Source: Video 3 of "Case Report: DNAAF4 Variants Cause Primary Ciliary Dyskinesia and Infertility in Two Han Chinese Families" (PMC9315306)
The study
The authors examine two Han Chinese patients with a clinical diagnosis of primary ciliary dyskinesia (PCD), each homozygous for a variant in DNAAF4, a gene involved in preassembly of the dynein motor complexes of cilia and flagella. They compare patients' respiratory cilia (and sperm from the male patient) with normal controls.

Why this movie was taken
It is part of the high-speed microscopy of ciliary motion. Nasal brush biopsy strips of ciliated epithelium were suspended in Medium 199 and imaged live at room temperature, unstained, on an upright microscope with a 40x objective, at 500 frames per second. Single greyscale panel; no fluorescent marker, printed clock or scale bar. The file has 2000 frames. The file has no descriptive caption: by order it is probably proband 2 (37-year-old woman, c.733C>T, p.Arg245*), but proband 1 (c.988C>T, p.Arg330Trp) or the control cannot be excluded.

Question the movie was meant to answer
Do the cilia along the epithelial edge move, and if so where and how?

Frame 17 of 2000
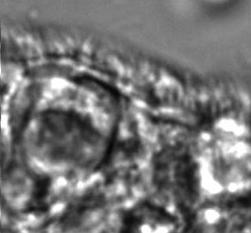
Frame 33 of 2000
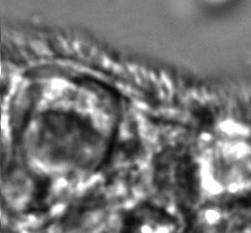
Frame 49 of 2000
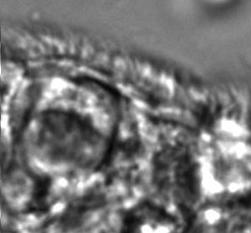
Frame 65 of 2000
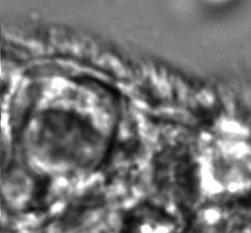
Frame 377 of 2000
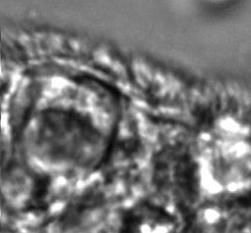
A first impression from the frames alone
A speck next to beating cilia jitters but is hardly transported, while other material travels along the same edge. Seen: a small speck stays less than about one fringe-height outside the tips in nearly all sheet frames from 17 to 1997. It shifts back and forth by a few speck widths, so it is probably not dirt on the camera. Its net creep over the movie is slight. A particle and two strands that entered beyond the dark boundary moved much farther in far less time. The notes do not mention the speck, and it limits their claim that material nearest the cilia travels fastest. Inference: it may be tethered by invisible mucus, lie in a stagnation or recirculation zone, sit out of the plane, or lie over a patch that beats fast (about 28 file frames) but pumps little. The last option would separate beat frequency from useful transport between neighbouring patches.

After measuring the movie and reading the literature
Speck circles with the beat, barely moves on
In one movie of beating human airway cilia, one speck near the tips circled about seventy times in step with the beat while creeping about fourteen times more slowly than one other particle farther along the edge; whether the speck is free or loosely held is unknown.

The tests that would decide the cause cannot be run here: there is no focus series, no second tracer at the speck's height and no way to release a tether. What follows rests on one speck and one comparison particle in one movie.

Each ciliary stroke differs only slightly from its return, so fluid near the tips mostly moves back and forth and only the remainder transports. The speck shows such a split. It was followed in 500 of 500 distinct frames, as one bright dot circling and changing focus. It swings 2.9 px each way horizontally and 1.5 px vertically; a synthetic speck that only creeps shows at most 0.25 px. It turns clockwise in 60 of 68 cycles.

The loop belongs to nearby cilia. Its mean period is 7.07 distinct frames, or 28 file frames, the strongest period in the fringe at columns 5-65. Locking beats all shifted controls in 3 of 10 fringe segments, all nearby, and fails in the others.

Net motion is small: 9 px up and left, against 44 px in a third of the time for a ring-shaped particle over the other end, a ratio of 14, or 21 over the same frames. The ring lies farther from the tips, so the ratio cannot rank the two patches. The ring oscillates too, well above synthetic controls, so oscillation by itself does not imply a tether.

The likeliest reading is a free or very loosely held particle circled by each beat, with a small remainder. Two measurements count against freedom: the creep fits a levelling curve better than a line, and only 41 of 67 cycle steps go up-left. Creep does continue in the last third. A stretching transparent strand therefore stays a strong rival, and beads fixed to ciliary tips also loop. The burst of orbit size in frames 601-800 is unexplained. Fast beating with weak pumping is a possible cause, untested.

The paper does not discuss particles in the passages read, and none of its three figures shows this experiment. The vigorous beating makes this almost certainly the control, so nothing here concerns DNAAF4. No similar moving speck was found in the other two videos, whose cilia hardly move.

The nearest result is a looping tracer beside an artificial cilium. Modelling of human nasal cilia expects slightly wavy, transport-dominated paths, and the matching experiment selected straight tracks. What is left as new is one long-lived loop beside human cilia, with cause open.

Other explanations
1. Held by a transparent, slowly stretching mucus strand or stuck to a ciliary tip: about 0.32. For: long stay, large orbit, levelling creep (AIC); beads fixed to ciliary tips trace asymmetric loops. Against: creep continues in the last third at 0.14 px/cycle, 13 to 20 px beyond the tips, no visible strand on it.
2. Depth: particle above or below the plane where mean flow is small, as the main reason: about 0.1. For: focus changes each cycle. Against: locked to the fringe in focus. Not tested; no focus series.
3. Patch that beats fast but pumps little: about 0.12, a possible cause within the best reading, not exclusive of it. No matched tracer; untested.
4. Recirculation or stagnation at the curved end: also within the best reading, not separable with one tracer.
5. Camera dirt, tissue shake or tracker error: under 0.01 (tissue shake 0.2-0.5 px, mostly at 18-20 frames; synthetic speck).
6. Several specks replacing one another: under 0.02; one continuous path.

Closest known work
Nearest: PMC3304323 (opened, passages): a tracer near one artificial cilium circles with the cilium's period while slowly translating. Same kind of motion; there an artificial magnetic cilium. New here: one instance beside human nasal cilia, with creep far smaller than the loop for about 70 cycles.
PMC5510810 (opened, passages): model of beads over human nasal cilia; steady flow dominates, oscillation matters only very near the edge, paths 'slightly wavy'. Here oscillation exceeds creep.
PMC5510807 (opened, passages): micro-beads tracked beside nasal edges; only straight tracks near an edge were selected, so a circling bead would be left out.
PMC12779159 (opened, passages): simulated particles trapped in swirls with little lateral displacement.
PMC5845650 (opened, passages): simulated mixing near and above cilia; no single loop measured.
PMC6197291 (opened, passages): bead fixed to a ciliary tip loops; supports the attached rival.
PMC8008965 (opened, passages): poor polarity and slow, uncoordinated beating impair bead transport in mouse trachea.

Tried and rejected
Camera dirt, tissue shake, tracker error: rejected.
My earlier argument that creep grows nearly in proportion to lag is withdrawn as evidence for a free particle: a levelling curve fits better.
Fringe amplitude as cause of the orbit burst: envelope correlations -0.38 to 0.33.
Pixel coherence map: high in static tissue too, replaced by patch locking with shifted controls.
Ring focus rhythm: no peak near its 11-frame motion, so not used.
Specks in Videos 1 and 2: none found in the sampled medium, with an injected positive control.
Time scale: distinct frames at 500 per second would imply about 71 Hz, implausible; file frames 2 ms apart imply about 17.7 Hz. No absolute speeds are claimed.

